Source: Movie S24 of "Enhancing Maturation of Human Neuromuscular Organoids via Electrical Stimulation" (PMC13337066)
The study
The authors grow 3D organoids containing spinal cord neurons and skeletal muscle from human induced pluripotent stem cells, expose some to repeated electrical pulse stimulation (EPS), and compare their structure and function with non-paced controls.

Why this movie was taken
It belongs to a set of three (control, stable EPS, increasing EPS) recording organoid movement in glutamate. This is a day 60 organoid from the stable group: 0.5 Hz, 10 V, 10 ms pulses for 30 min every other day from day 30 to day 60. The line is probably WTC-11 with GFP-tagged titin, but the label does not say. Medium with 25 µM glutamate was added before recording, then mostly removed to limit drifting. Single grey-scale transmitted-light view, no fluorescent marker shown, of part of the organoid's outer border, at an outer edge where neural and muscle regions meet. Original recordings were about 10 min at 0.096 s per frame; this file's playback timing is not stated and no clock is printed. Scale bar 50 µm.

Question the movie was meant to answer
Does the organoid border move in glutamate, and if so how far, how often and in what pattern?

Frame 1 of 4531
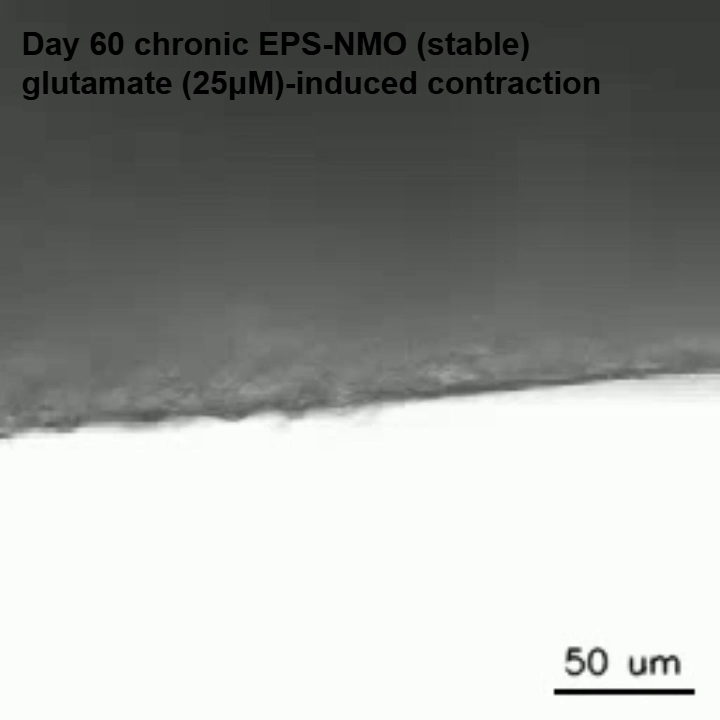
The organoid is a small human neuromuscular circuit in which spinal neurons and skeletal muscle have grown together, and its outer border serves as the readout of muscle force. Glutamate should excite interneurons and motor neurons through their ionotropic receptors. Motor axons would then release acetylcholine onto nicotinic receptors on the muscle fibres, and the resulting action potentials would release calcium from the sarcoplasmic reticulum so that the sarcomeres shorten. Because skeletal muscle is not normally driven directly by glutamate, border movement would suggest working transmission from neuron to muscle, although spontaneous muscle twitches or drift of the whole organoid could also shift the edge. The 30 days of pacing are this tissue's training history, which may have matured its fibres or synapses; this movie alone cannot show that without the control.

The tissue has already been given glutamate, so this frame is a positional reference rather than an untreated baseline, and one frame cannot tell relaxed from contracted muscle. The organoid is thick enough to block most of the light, and only its thin rim shows cellular texture. The margin is continuous, partly smooth and partly roughened by small projections, probably loose cells or matrix. Neither fibres nor axons can be identified here.

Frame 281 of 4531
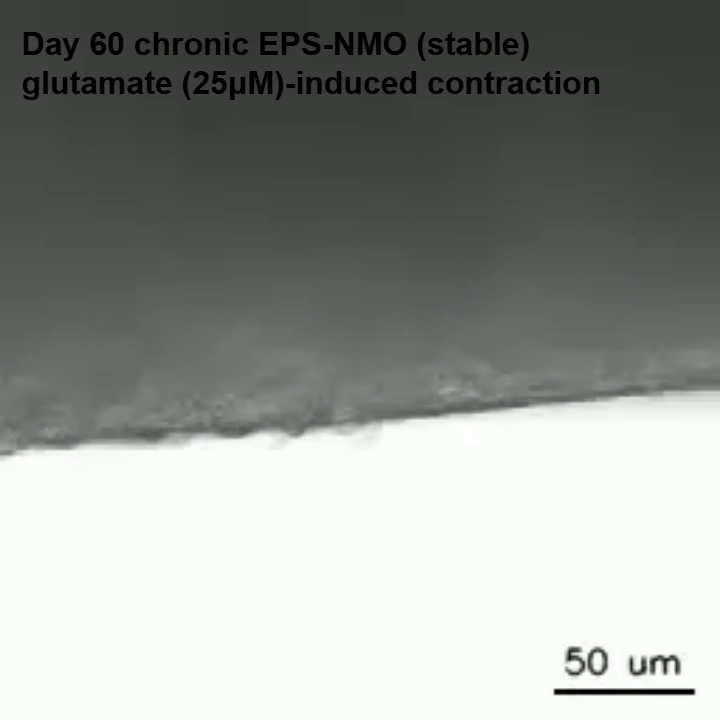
The organoid is being carried slowly outward, toward the medium, and this is more likely drift or settling of the whole tissue than muscle work. The border advances about 6 µm in small steps that all go the same way, with no return. Its slope hardly changes, and the small projections and bright patch in the rim keep nearly the same spacing. Fibres shortening beneath this stretch would be expected to pucker the rim or bring these landmarks together, and a twitch should reverse as calcium is pumped back into the sarcoplasmic reticulum and cross-bridges detach.

A slow change in tone, or contraction elsewhere pushing this region along, could also produce such a shift, and a single border cannot exclude either. Brief twitches could fall between the moments compared. So far there is no clear evidence that glutamate-excited motor neurons are driving the muscle, though this does not show that transmission is absent.

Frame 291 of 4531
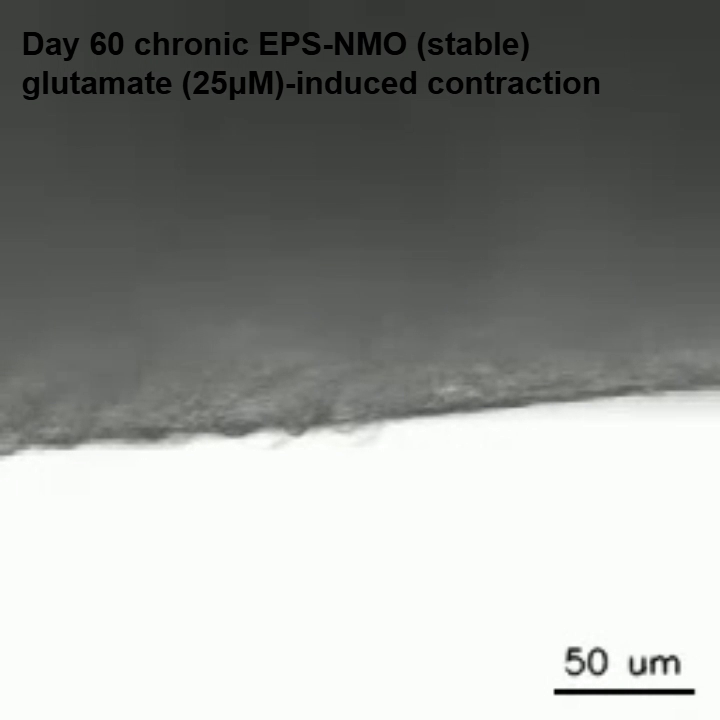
The organoid border is essentially at rest over these ten frames, with no sign of the muscle shortening and relaxing. The edge, the small projections and the bright patch in the rim hold their positions and spacing. The rim's grain looks crisper only because the video compression refreshed, so this is not cells rearranging or fibres tensing.

The interval is about 1 s if the file keeps the original frame rate. At the earlier average pace the slow outward shift would add only about 0.2 µm, too little to tell whether it has stopped. The stillness argues against a sustained contraction building at this stretch of border. It does not show that glutamate left the motor neurons silent: they may be firing below what the muscle needs to move this edge, driving fibres elsewhere, or resting between bursts. A very brief twitch could also have been missed.

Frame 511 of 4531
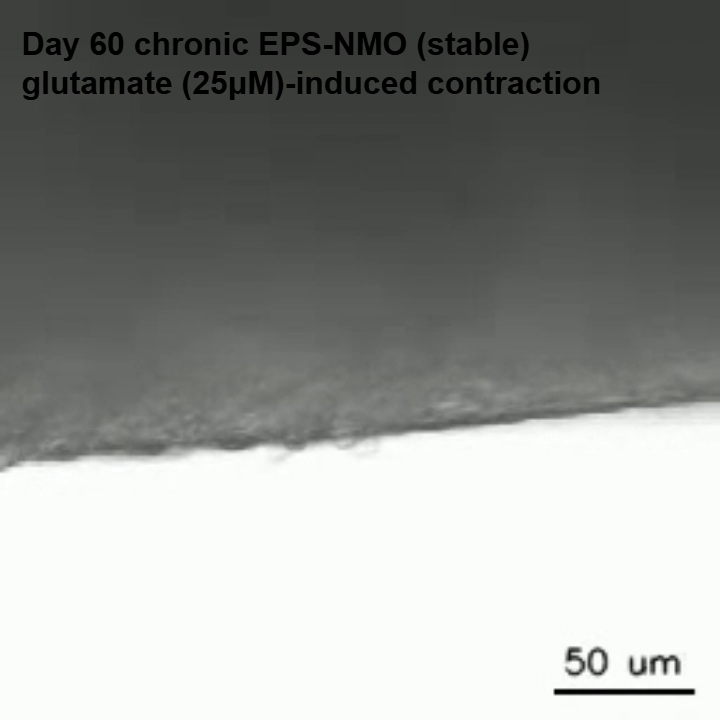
The organoid is still creeping outward toward the medium, so the stillness of the last note was a short sample of a continuing slow shift, now with one possible faint twitch in it. The border advances about 4–5 µm at close to 0.2 µm per second, the earlier pace, at the original frame rate. The slope hardly changes and the projections and bright patch keep their spacing, so this part of the tissue is being carried rather than deforming. Passive drift or settling in the shallow remaining medium best fits that.

Near the start the projections and patch slide about 2 µm along the margin toward the smooth end, with roughly 1 µm of inward movement, and most of the shift is gone within about 1.5 s. Drift does not reverse like this. A brief calcium release in a few fibres elsewhere could tug the rim so slightly, but a single displaced moment this small could also be vibration.

No larger pull appears, so if motor neurons are firing they recruit little of the muscle attached here. Glutamate-driven transmission remains neither shown nor excluded.

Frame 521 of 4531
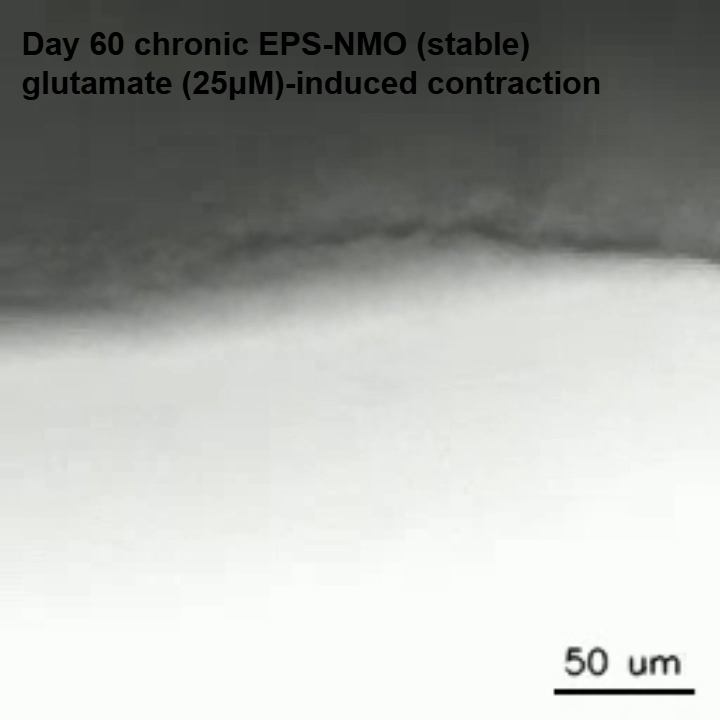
The organoid has probably contracted: its border is jerked about 50 µm or more into the tissue within ten frames, roughly 1 s at the original rate. Most of that is complete within about 0.7 s, after which the border stays withdrawn. The earlier outward creep was only about 4 µm in some 21 s, so slow drift cannot explain this.

The nearly straight edge becomes arched and partly defocused, and the projections and bright patch can no longer be recognised, so the tissue has bent, tilted or rolled as well as moved. Many fibres shortening together could do this, probably as a motor neuron burst releases acetylcholine and calcium floods their sarcomeres. Local shortening cannot be separated from a pull by muscle elsewhere.

A knocked dish, stage movement or cut in the recording could also produce one jump. A return to the old outline, and repeats, would favour muscle; attributing it to glutamate would need untreated or receptor-blocked recordings.

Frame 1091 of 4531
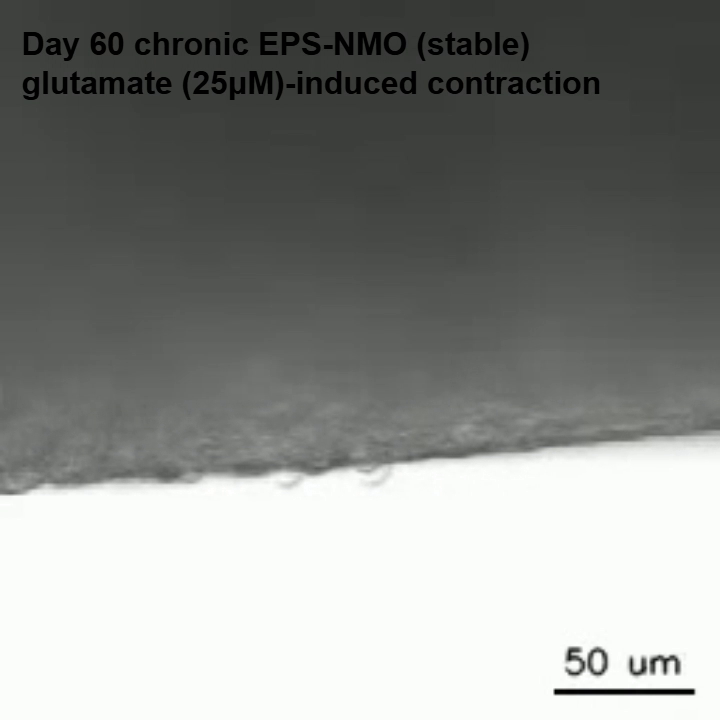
The organoid has relaxed after the sudden withdrawal, which strengthens the case that this was a muscle contraction. Its border swings back outward by roughly 45–50 µm and regains its nearly straight outline, with projections and bright patch recognisable again, all within about 9–10 s at the original frame rate. Calcium is probably pumped back into the sarcoplasmic reticulum, cross-bridges detach, and the bent tissue springs back.

The recovery then slows: the border advances about 5 µm in the next 9 s, then less and less, to roughly 1 µm over the final 9 s, while sliding slightly along itself. Viscoelastic recoil of cells and matrix, or fading residual tone, fits this deceleration. Yet the border ends about 10 µm beyond where it stood before the contraction, which simple elastic return cannot explain, so the earlier drift or settling probably continues underneath.

A cut or permanent stage shift now looks unlikely, though a passing knock is still possible. No second large withdrawal appears. One brief slide of about 2 µm along the margin toward the smooth end, roughly 26 s after the contraction, could be a faint twitch. Glutamate's role remains untested.

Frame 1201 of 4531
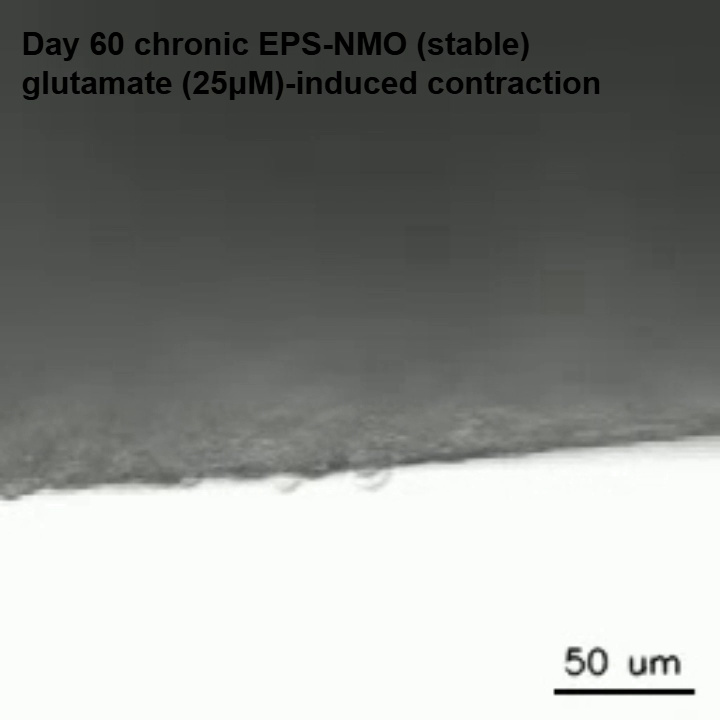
The organoid has gone no further than a slow outward creep, with no second strong contraction to show that its motor neurons have burst again. Its border moves about 1–2 µm toward the medium in roughly 10 s at the original frame rate, with the projections and bright patch carried along at nearly constant spacing, so the rim is being transported rather than shortened.

This pace, a little over 0.1 µm per second, is about half to two-thirds of the creep before the withdrawal. It is no longer slowing clearly. Passive drift that is itself losing speed is probably superimposed on the last of the tissue's viscoelastic recovery, and the shift is too small to separate them.

A withdrawal as large and slow to recover as the first should have been caught here, so about a minute has probably passed without one. The muscle may be waiting on an infrequent network burst, while synaptic depression or glutamate receptor desensitisation could also quiet the circuit. Smaller, faster twitches could still be missed.

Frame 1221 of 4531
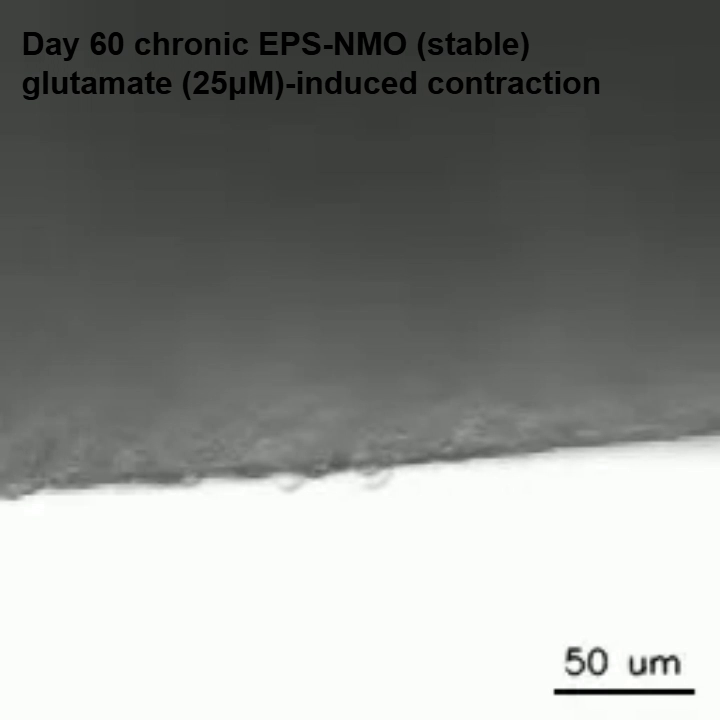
The organoid has probably twitched weakly. Its border is pulled about 2 µm into the tissue and slightly along itself, then returns almost to its starting place, the whole excursion taking no more than about 1.3 s at the original frame rate. The bright patch and projections travel with the edge, and the smooth stretch moves more than the roughened end, so the rim tilts slightly rather than puckering. This suggests a pull from muscle elsewhere more than shortening here.

A single action potential or short burst in a few fibres could do this: a brief calcium release is quickly pumped back, the cross-bridges detach and the tissue springs back. The earlier 50 µm withdrawal, with its recovery over seconds, probably recruited far more muscle. Such small movements could have slipped between the moments compared before.

One displaced moment cannot exclude vibration or moving medium, and a twitch could be spontaneous, so a glutamate-driven motor neuron origin remains a guess.

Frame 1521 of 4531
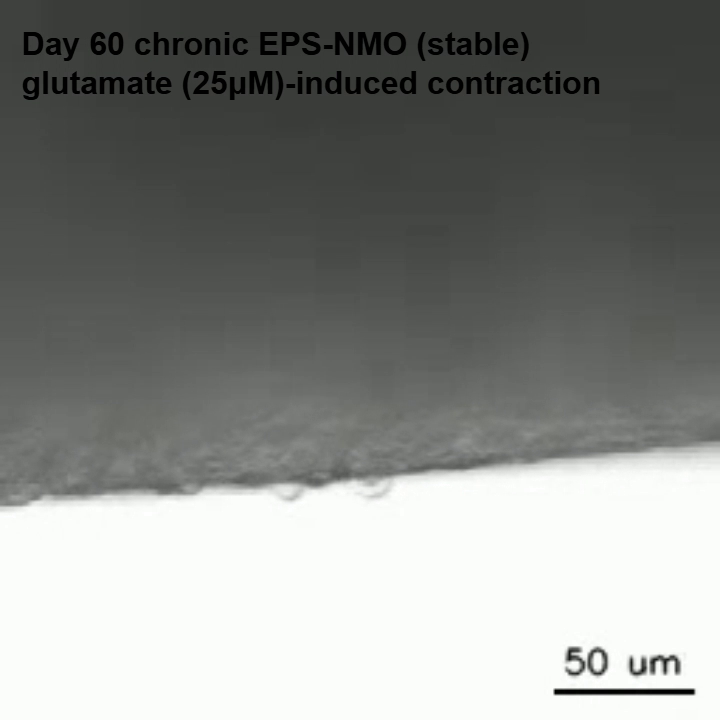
The organoid has probably twitched weakly once more during an otherwise quiet half-minute. About 20 s into the interval at the original frame rate, the border is pulled in by about 1–2 µm along the roughened half and 3–4 µm at its smooth end. The projections slide nearly 2 µm toward that end, and nearly all of it is undone within about 2–3 s. The direction and tilt match the previous weak displacement, and two consecutive displaced moments make a passing vibration less likely. A short motor neuron burst or spontaneous firing in a few fibres beyond the smooth end could do this.

Apart from that, the border only creeps outward by about 3 µm in roughly 29 s. The projections keep their spacing, so the tissue is being carried. The average pace is somewhat slower than before the possible twitch, as expected if passive drift and viscoelastic recovery are both fading.

A withdrawal as large and slow to recover as the first should have been caught, so about 95 s have probably passed without another. Small events without a large one suggest a circuit that is not silent but recruits few fibres. Glutamate's part in that cannot be told here.

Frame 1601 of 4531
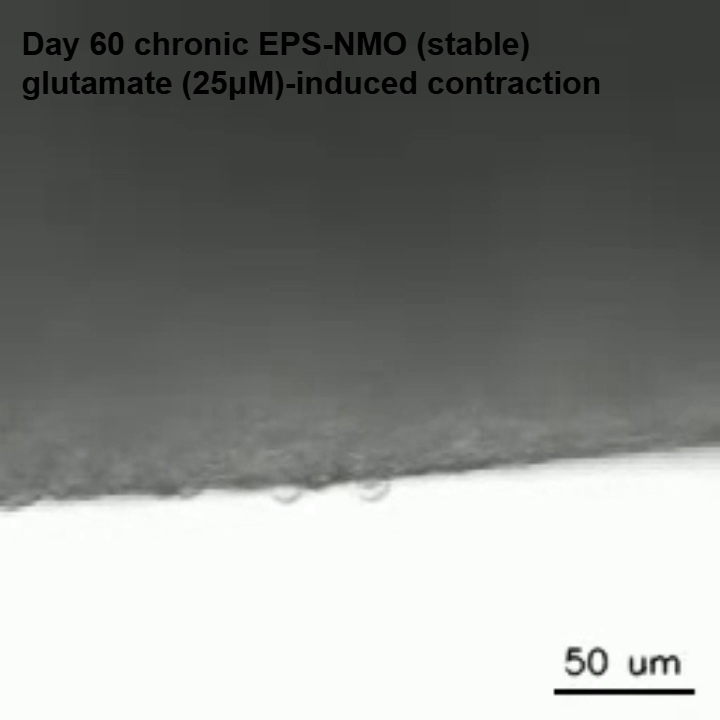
The organoid has probably contracted again, at intermediate strength. Within about 1.3 s at the original frame rate, the border withdraws roughly 7 µm at its roughened end and 14 µm at its smooth end, while the projections slide about 5 µm along the margin. Their spacing holds, so the rim is tilted and pulled, most likely by fibres deeper in the tissue or beyond the smooth end.

Relaxation is slower: the border has nearly returned about 4 s later, the smooth end lagging, and finishes about 1 µm beyond its start. Calcium clearance alone should relax fibres faster, so repeated motor neuron firing probably prolongs the pull, with viscoelastic recoil slowing the return.

The same direction and tilt as in the weak displacement make that more likely a real twitch. Withdrawals of about 2, 10 and 50 µm suggest variable fibre recruitment, and this recurrence weakens the passing-knock explanation. Spontaneous firing could still produce it without glutamate.

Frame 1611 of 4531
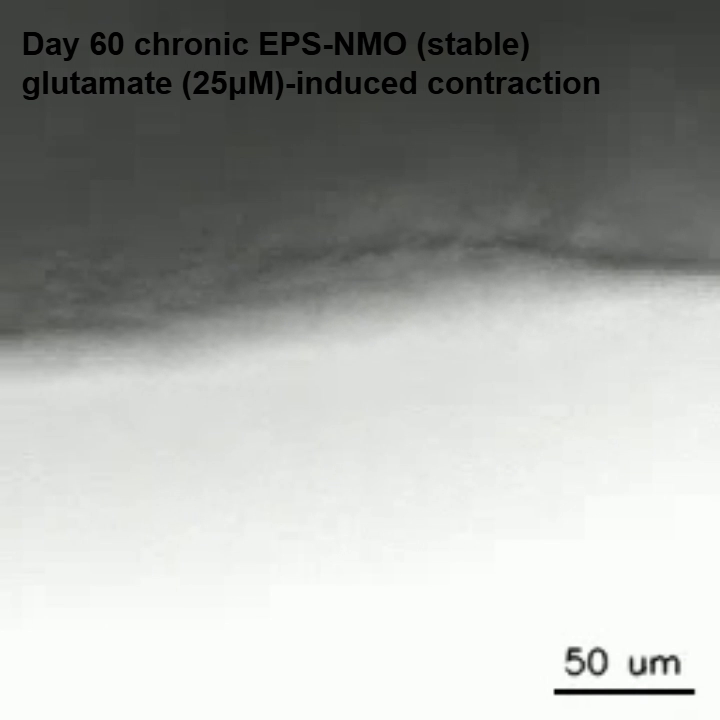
The organoid has probably contracted strongly again, with its border withdrawing about 50–60 µm into the tissue. Most of this happens within about 0.5 s at the original frame rate, and a smaller further pull follows by 1 s, with no relaxation yet. The smooth end again moves somewhat farther, and the margin again becomes arched and defocused, with its projections lost from view. The tissue has therefore bent or rolled, so border travel does not directly measure fibre shortening.

The similar size and shape of this withdrawal and the first, roughly 105 s apart, suggest the same large muscle population being recruited, and make a chance knock much less likely. Probably many motor neurons fired together, and summed calcium release is keeping the fibres shortened. The intermediate contraction only seconds earlier may have been a partial burst of the same network as its excitability rose, though one sequence cannot show this. Muscle firing on its own, or neurons bursting without glutamate, remain possible.

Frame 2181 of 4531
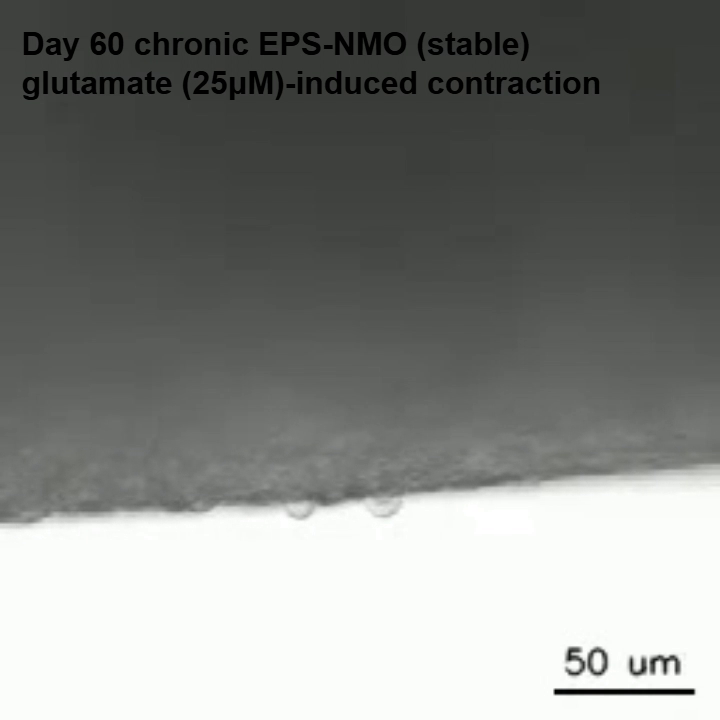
The muscle has relaxed from the second strong contraction, and the organoid is recoiling much as it did after the first. Its border returns about 50–60 µm within the first 9 s or so at the original frame rate, regaining its nearly straight outline and recognisable projections. It then advances roughly 5–7 µm in the next 9 s, slowing to about 1 µm per 9 s by the end, while sliding some 12 µm along itself toward the roughened end. The projections keep nearly the same spacing, so this rim is carried rather than reshaped.

Calcium reuptake and cross-bridge detachment probably account for the fast phase. The early part of the slow phase is likely viscoelastic rebound of cells and matrix, or fading muscle tone. The border passes its earlier resting place and ends about 6–7 µm beyond it, as it also did after the first contraction, so drift or settling outward is probably added to the recoil.

No further large withdrawal appears in this 55 s, which suits infrequent motor neuron bursts separated by quiet periods. Brief twitches could be missed, and glutamate's role remains untested.

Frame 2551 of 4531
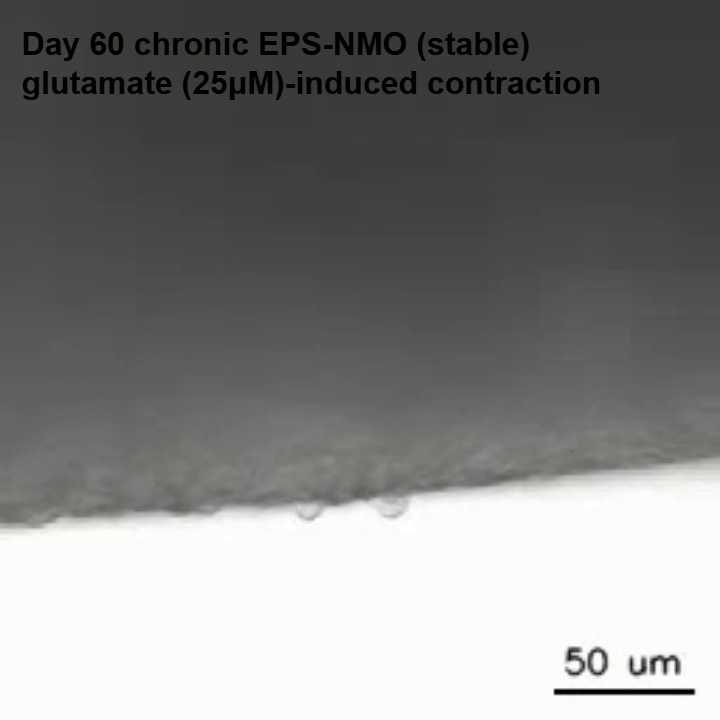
The organoid spends most of this interval in quiet recovery, then its muscle has probably begun to contract again, mildly. For about 35 s at the original frame rate the border creeps outward by only 2–3 µm, slightly more at its smooth end, as the tissue finishes recoiling or drifts. At the very end that smooth end is pulled in by about 5–6 µm within less than a second, the roughened end by no more than about 2 µm, and the projections slide roughly 4 µm toward the smooth end.

The slide is opposite to the one seen during recoil, and the projections keep their spacing. The tilt also matches the earlier weak and intermediate displacements, and the speed excludes drift, so muscle deeper in the tissue or beyond the smooth end is probably pulling again, perhaps after a partial motor neuron burst.

The interval stops while the border is still displaced, so this could be a small twitch or the onset of a larger contraction. It comes about 90 s after the second strong contraction, but its neural origin and any link to glutamate remain guesses.

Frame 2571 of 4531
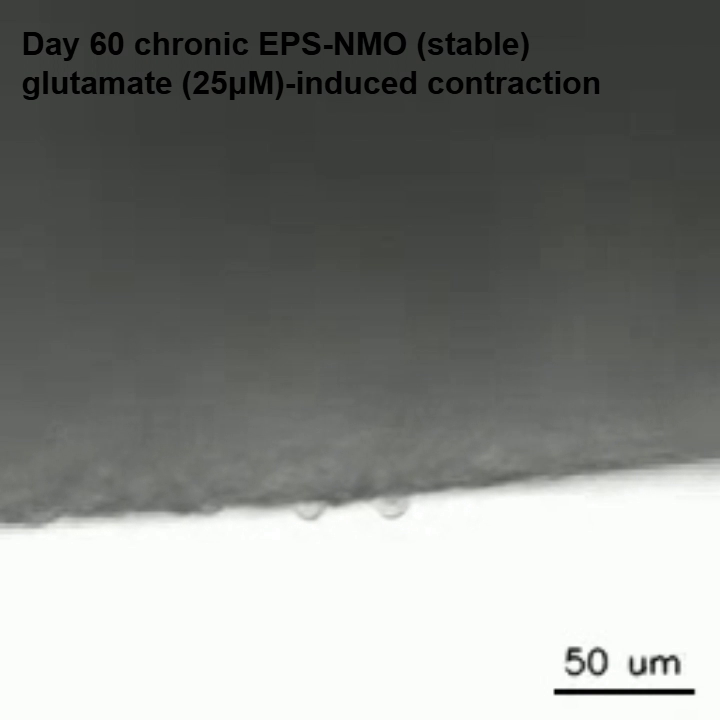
The organoid's muscle has probably pulled again and then partly relaxed. Within about 0.7 s at the original frame rate, the border withdraws a further 8 µm at its smooth end and 4 µm at its roughened end, while the projections slide about 5 µm toward the smooth end. Within another second it is back where this interval began, and it barely moves over the last 0.3 s.

The mild displacement of the last note was therefore not the peak. Added together, the smooth end moved about 14 µm, similar to the intermediate contraction before the second strong one. The projections keep their spacing, so muscle deeper in the tissue or beyond that end probably does the pulling.

Stopping short of the earlier resting position suggests either residual tone or slow recoil. Motor neurons firing repeatedly, with a twitch added to already shortened fibres, could explain this stepwise pull. Spontaneous muscle firing could too, so glutamate's role remains unproven.

